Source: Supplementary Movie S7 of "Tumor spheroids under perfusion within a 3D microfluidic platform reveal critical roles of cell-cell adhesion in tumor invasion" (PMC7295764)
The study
The authors co-culture two human breast cell lines, metastatic MDA-MB-231 and non-tumorigenic MCF-10A, embed the co-cultures in collagen in a microfluidic device, and test what slow fluid flow does to invasion and cell-cell adhesion.

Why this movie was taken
It documents the preparation step before any collagen or flow. A 1:1 mixture of the two lines is seeded into non-adherent microwells (200 µm diameter, 220 µm high, Pluronic F-127 treated). Six wells are in view, three across and two down, all under the same condition. Green: MDA-MB-231 cells expressing EGFP. Red: MCF-10A cells expressing a dTomato variant. Where the two signals overlap, the image looks yellow or orange. Filmed without rocking; one frame every 15 min for about 24 h. Field about 740 × 490 µm (about 1.3 µm per pixel); no scale bar or clock is printed.

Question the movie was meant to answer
How do the two cell types behave and arrange themselves in the microwells over the first day, and is this similar from well to well?

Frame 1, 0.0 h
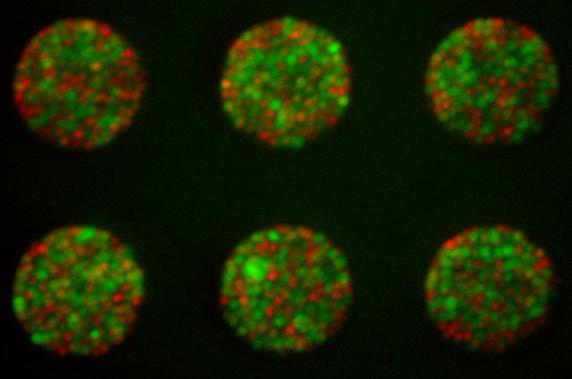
Two human breast lines with opposite adhesive habits have just been dropped together into wells they cannot grip. MCF-10A cells (dTomato) are epithelial; in other work their spheroids are smooth, with a joined cortical actin rim that indicates high surface tension (PMC11078555). MDA-MB-231 cells (EGFP) are mesenchymal-like, lack classical cadherins and aggregate poorly unless E-cadherin is added (PMC2656544). Because Pluronic blocks attachment to the wall, cells can hold only onto one another, so the experiment asks whether differences in cohesion and cortical tension, plus cell motility, will compact and sort a mixture, and whether every well ends up alike.

At this moment the cells have settled but show no sign of having organised. Rounded single cells fill each well out to its wall, so the disc outline is the well's shape and not yet that of a cohesive tissue. The lines are interspersed at the scale of one or a few cells. The mix is not perfectly even: in every well but the lower middle one, dTomato signal lies on average 3 to 5 µm nearer the rim than EGFP, probably from how cells settled or were imaged in depth.

The EGFP-bright body in the lower middle well, nearly 30 µm across, could be a pre-existing clump or an unusually large cell. Places where both markers coincide most likely reflect cells stacked in depth, since this view blurs layers together, rather than fused cells.

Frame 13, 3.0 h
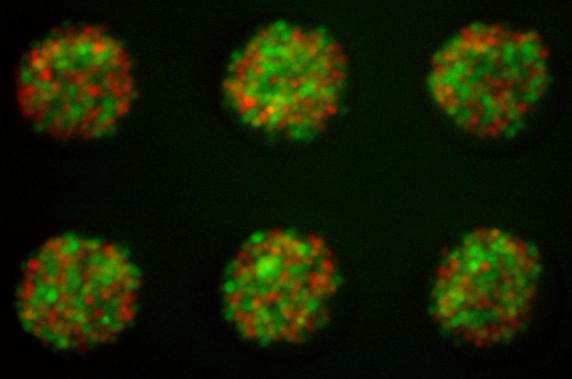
The cells have started to hold onto one another and draw together, turning a loose layer shaped by the well into an early aggregate. Narrowing is slight for the first hour, about 2 to 5 percent, then quickens, and by 3 h all six discs are about a tenth narrower. Wells therefore compact at much the same rate. Their edges have become bumpy, with single cells jutting out, so the margin is not yet smoothed by strong tissue tension. New cadherin contacts, probably mainly among MCF-10A cells, and actomyosin pulling on them could drive this. Cells piling up in depth could also narrow the disc, and this view cannot separate the two.

The layer already moves as a linked sheet. In the upper middle well the whole pattern turns step by step, roughly 60 to 70° over 3 h, so the bright dTomato cells that appear to travel along its rim are carried with their neighbours. Contacts must already pass force across the disc.

Compaction is running ahead of sorting: same-type patches have not grown, and both lines remain finely interspersed. Some EGFP cells now protrude from the upper middle rim, but dTomato cells still occupy the margins too.

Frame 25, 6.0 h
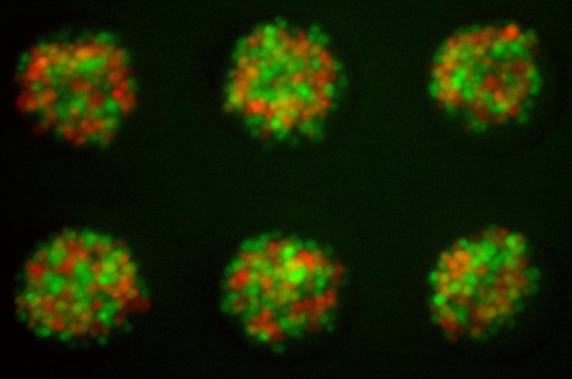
Sorting now begins to show, as like cells gather and the mixture coarsens slightly. In the lower middle well, scattered dTomato cells become patches several cells across, clearest from about 5 h, while EGFP cells line more of its upper and left rim. The upper middle rim and the top of the upper left aggregate also gain EGFP cells. MCF-10A cells probably keep the contacts they make with each other, while weakly held MDA-MB-231 cells are displaced outward; differences in motility could contribute.

Sorting is partial and uneven: dTomato cells still hold the left margin of the upper left aggregate, and a dTomato group bulges from the lower left one. On average dTomato cells still lie a little nearer the rim than EGFP cells, though the gap is closing in most wells. Narrowing has slowed in most wells, though the upper right aggregate still shrinks; irregular outlines suggest local pulling rather than uniform tension.

The lower middle aggregate turns by about 50°, about half of it in one step between 4.5 and 4.8 h. The EGFP-bright body shifts nearly 40 µm mostly because it is carried round, so the move is not evidence of migration. By 6 h two bright spots about 30 µm apart are seen where one was; a clump, a division or a neighbour coming into focus could each explain this.

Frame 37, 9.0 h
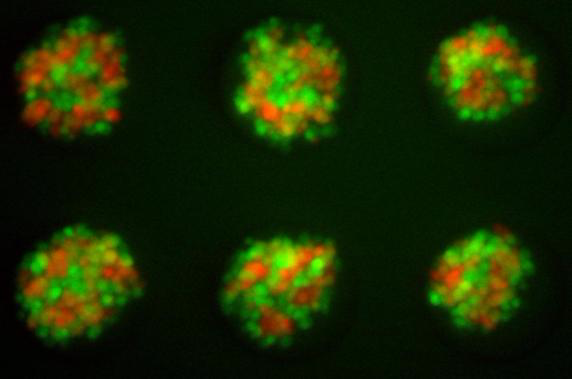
MCF-10A cells are now consolidating into cohesive islands, and MDA-MB-231 cells increasingly occupy the spaces around them. This is clearest in the lower middle well, where loose dTomato patches condense into compact domains with blurred cell boundaries, and EGFP cells bead around the lowest one. Cadherin contacts that spread and tighten would produce this, though blur in depth could exaggerate the smoothness. In the upper right and both lower right-hand wells of the array's bottom row, the average position has inverted since about 7.5 h, with dTomato cells now lying deeper than EGFP cells.

The exposed dTomato bulge of the lower left aggregate persists to about 8.5 h and is increasingly capped by EGFP cells. The whole aggregate then turns by about 25° between 8.8 and 9.0 h, which carries that group round the rim rather than drawing it in. The upper right aggregate also turns, by roughly 60° over 3 h. The process is incomplete: dTomato groups still reach the upper left margin, and one protrudes atop the lower right aggregate. Several separate islands per well suggest local sorting outpaces their fusion into one core.

Narrowing continues slowly, with the lower right aggregate rounding up. The lower middle pattern changes abruptly between 7.2 and 7.5 h, probably by rolling or refocusing. Afterwards one large EGFP-bright body, about 30 µm wide, and a smaller bright spot lie some 40 µm apart, so whether these are the earlier pair is unclear.

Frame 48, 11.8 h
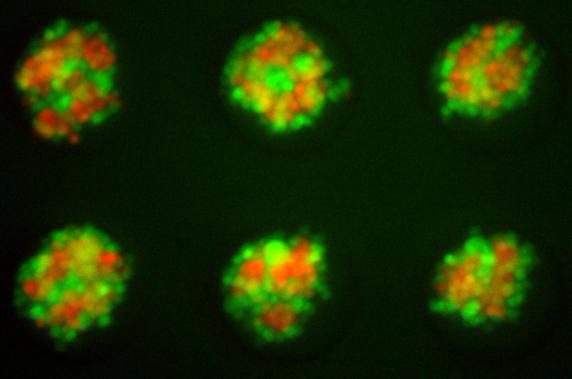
The aggregates now behave as cohesive bodies while their MCF-10A islands keep merging. In the lower middle well, separate dTomato patches on one side join into one broad domain by about 10.5 h, while the lowest island stays apart behind EGFP cells. Spreading cadherin contacts and cortical tension probably drive this fusion, slowed by the intervening MDA-MB-231 cells.

The upper middle aggregate turns as a unit by nearly 70° between 9.0 and 10.0 h, carrying a bright dTomato group about 30 µm along its lower side, then swings partly back by 11.8 h. The upper right one turns about as far, roughly 80 to 90° by 10.5 h, and its pattern changes so much around 10.0 to 10.2 h that it probably also rolled out of plane. Not every new arrangement there is therefore sorting. The lower right aggregate hardly turns, so the gathering of its dTomato patches is better evidence of cells rearranging.

EGFP cells now line most margins, and a few trail from the upper middle rim, consistent with weak cohesion. The upper left aggregate is the exception, with a dTomato lobe still exposed. The EGFP-bright body remains one large rounded spot, now near the rim.

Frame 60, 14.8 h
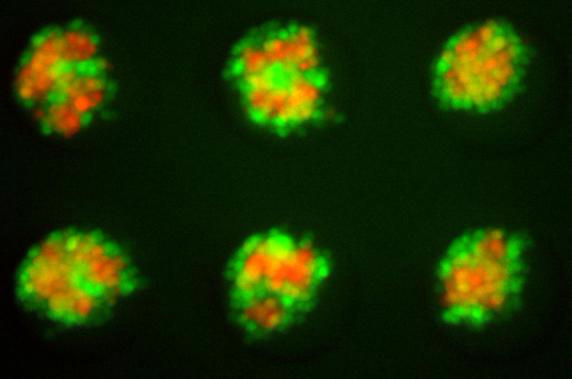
The aggregates are approaching an MCF-10A core wrapped by MDA-MB-231 cells, at different rates. The upper right one is among the furthest along: its dTomato cells have gathered into one central mass, with EGFP cells around nearly the whole rim. The lower right core also consolidates but still reaches the left margin. Stronger cohesion and cortical tension among MCF-10A cells would favour this arrangement. Even in the upper left, the slowest well, dTomato cells no longer lie nearer the rim on average than EGFP cells.

The lower left aggregate makes roughly a quarter turn, mostly between 13.5 and 14.0 h. Its dTomato patches, central EGFP cluster and trailing EGFP cells move round together, so contacts hold the whole body together as it moves, as in earlier turns elsewhere. Uneven cell traction or contraction on a wall offering little grip may drive the turn, though fluid disturbance is possible.

Elsewhere sorting is stalled by geometry: dTomato bands enclose an EGFP pocket in the upper middle aggregate, and EGFP cells still isolate the lower middle island. The upper left aggregate narrows and its dTomato lobe draws in but stays exposed.

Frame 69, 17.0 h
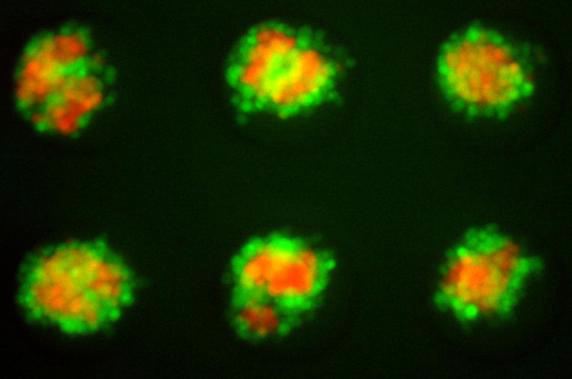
The spheroids turn as whole bodies while their MCF-10A cores slowly consolidate. The upper middle aggregate swings about 70° one way by 15.0 h, most of the way back between 15.8 and 16.2 h, then further by 17.0 h, carrying its dTomato bands and trailing cells with it. The lower right one turns about 55° by 16.0 h and largely returns by 17.0 h. Such abrupt, reversing jumps fit slipping on a non-adherent surface, with small fluid disturbances or sudden release of local contacts as possible triggers. The upper right aggregate instead turns some 65° in one direction over four successive frames, 14.8 to 15.8 h, so sustained cell-driven rotation cannot be excluded in every well. The wells turn at different times and in different directions, which argues against a shift of the whole plate.

Sorting continues beneath this. The upper middle EGFP pocket survives each turn but shrinks and dims as dTomato cells close around it; trapped MDA-MB-231 cells may be squeezed out or shifted in depth. The lower left aggregate gains a more continuous core and EGFP rim. Rim EGFP cells remain beaded and loosely held, fitting weak cohesion.

Two wells still lag: the lower middle island bulges outward without merging, and the upper left dTomato margin stays exposed.

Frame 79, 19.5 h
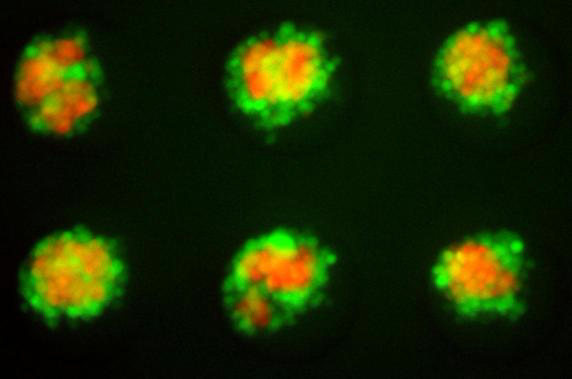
The MCF-10A domains keep drawing together, and several aggregates round up as they do, fitting continued cadherin contact spreading and cortical tension, though slow and uneven. The lower left aggregate becomes gradually rounder, its length falling from about 1.23 to 1.15 times its width, with EGFP cells around its rim. In the upper left, the dTomato lobes close up, narrowing the EGFP cleft between them, and the whole body narrows, but its dTomato margin is still uncovered.

The lower right aggregate turns stepwise by about 55° between 17.0 and 18.2 h and then holds that pose. Its protruding dTomato arm becomes part of a compact core that sits off-centre, nearly bare on one side and capped by EGFP cells on the other. Contraction or a changed viewing angle could explain the arm's loss. The upper right aggregate jumps about 20 µm and turns nearly 40° within one frame at 17.8 h, then returns almost exactly by 18.0 h. So quick and complete a reversal looks more like a passing disturbance or slip than cells crawling.

The upper middle pocket keeps filling with dTomato signal as the body turns a further 30°. In the lower middle, the island lies closer to the main domain and stretches toward it by 19.5 h, possibly the start of fusion, but EGFP cells still separate them.

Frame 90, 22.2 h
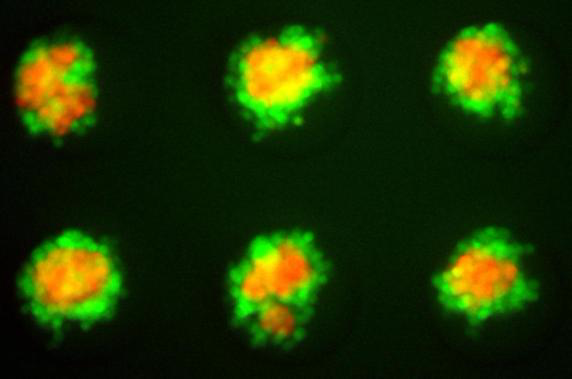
Most aggregates are now converging on one MCF-10A core inside a loose MDA-MB-231 coat. In the upper middle well, the two dTomato bands become a single mass as the EGFP pocket loses its outline, already by about 20.5 h, fitting contact spreading between them. Later detail is uncertain, because dTomato brightness there reaches its display limit. Overlapping signal remains over much of the core, so some EGFP cells may still lie inside, above or below it. The lower left core looks speckled until 22.0 h, then compact with a thicker EGFP rim one frame later; a change that abrupt suggests a roll or refocusing as well as sorting.

The lower middle aggregate turns by about 30°, gradually over the interval and fastest between 21.2 and 21.8 h, carrying its island and EGFP-bright body round together. The island rounds up but stays behind EGFP cells, so its earlier stretching did not lead to fusion. Its rounding fits cohesion and tension acting within it. From about 21.2 h EGFP signal overlaps more of the island, so MDA-MB-231 cells probably lie over or under it.

EGFP cells now cover more of the lower right core, which turns about 30° at the end, while rims stay ragged with straggling cells, as weak cohesion predicts. The upper left aggregate still has exposed dTomato cells and an EGFP cleft, so wells share a trend but not a pace.

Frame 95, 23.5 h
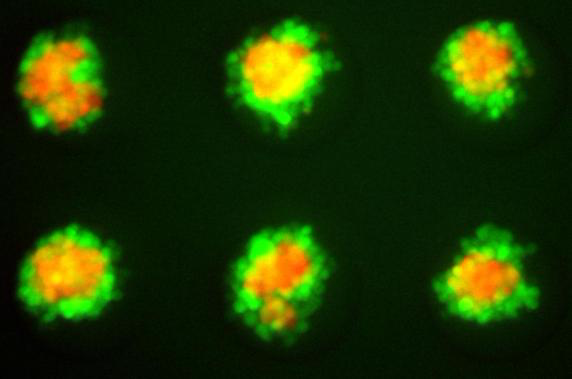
The aggregates have largely settled into their sorted state, and over this last hour they mostly tidy their edges. In the lower left, the dTomato core becomes rounder and the straggling EGFP cells draw in. In the upper right, a tongue of EGFP cells appears to swing round the rim by about 23.2 h and back by 23.5 h, but the whole aggregate turns about 25° and returns over the same time, so the tongue is at least largely carried. It reaches just as far from the core throughout, about 80 µm, showing that loosely held MDA-MB-231 cells stay attached as the body moves.

The lower middle island stays distinct, and EGFP signal overlapping it strengthens a little further. MDA-MB-231 cells probably lie over or under it; a slight roll could expose them, and all wells also look slightly brighter. The upper left cleft persists too, though its exposed margin gains a thin EGFP cover.

Across wells, then, the trend is shared: MCF-10A inside, MDA-MB-231 outside, fitting differential cohesion and tension. How complete it is varies, probably with starting arrangement. This movie does not measure cadherin or tension.

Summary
Cells that cannot grip the wall hold only one another, so differences between the two lines can organise the mixture. At 0.0 h MCF-10A (dTomato) and MDA-MB-231 (EGFP) cells are finely interspersed in well-shaped discs, with dTomato signal slightly nearer the rim in five of six wells. They compact first: all six discs are about a tenth narrower by 3 h, and roughly a fifth to a quarter by 21 h, though cells piling up in depth may contribute. Whole aggregates turn from the first hours on, so contacts transmit force across them early. Sorting becomes visible around 5 to 6 h, as MCF-10A cells gather into patches. These condense and merge from 9 to 15 h while MDA-MB-231 cells come to line the margins. By 23.5 h most have an MCF-10A core in a ragged MDA-MB-231 coat. In other work MDA-MB-231 cells lack classical cadherins and aggregate better when given E-cadherin (PMC2656544), and MCF-10A spheroids carry a joined cortical actin rim indicating high surface tension (PMC11078555). Such differences would explain this, probably with motility contributing, but the movie measures none of these.

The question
The movie answers this clearly for the overall trend and partly for final architecture and uniformity. In all six wells the lines go from mixed (0.0 h) through patchy (around 6.0 h) to MCF-10A cells mostly inside and MDA-MB-231 cells mostly outside by the end. Pace and completeness differ. On average dTomato cells come to lie deeper than EGFP cells from about 7.5 h in the upper right, lower middle and lower right wells, about 9 to 10 h in the upper middle and lower left, and only about 14 h or later in the upper left. At 23.5 h the upper left core keeps an EGFP cleft and a thinly covered margin, the lower middle keeps a separate island, and the lower right coat is uneven. Overlapping signal leaves the arrangement in depth unresolved, and six wells under one condition cannot establish how variable the outcome is.

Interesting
First, aggregates turn in steps, sometimes reversing, without rocking (from the first 3 h to the end), at different times and in different directions in different wells. Slipping after local contacts release, or fluid disturbance, could cause this, and one-way turns lasting an hour could be cell-driven; that they turn is fairly certain, the cause is not. It also means that a cell group moving along a rim is often being carried. Faster imaging with tracer beads, with and without a myosin inhibitor such as blebbistatin, would help separate these.

Second, the lower middle MCF-10A island stays separate for hours, even after stretching toward the main domain. Intervening MDA-MB-231 cells may act as a barrier that traps sorting short of completion. Confidence is moderate, because the domains could join out of view. Confocal or light-sheet imaging, longer filming and varied cell ratios would test it.

Third, a large EGFP-bright body, nearly 30 µm across at 0.0 h, is followed to about 6 h, when two bright spots appear, and one of similar size persists from 7.5 h to the end near the rim. An abrupt pattern change between 7.2 and 7.5 h means they may not be the same object. It could be a polyploid giant tumour cell or a tight clump; confidence is low. Nuclear and membrane labels would decide.

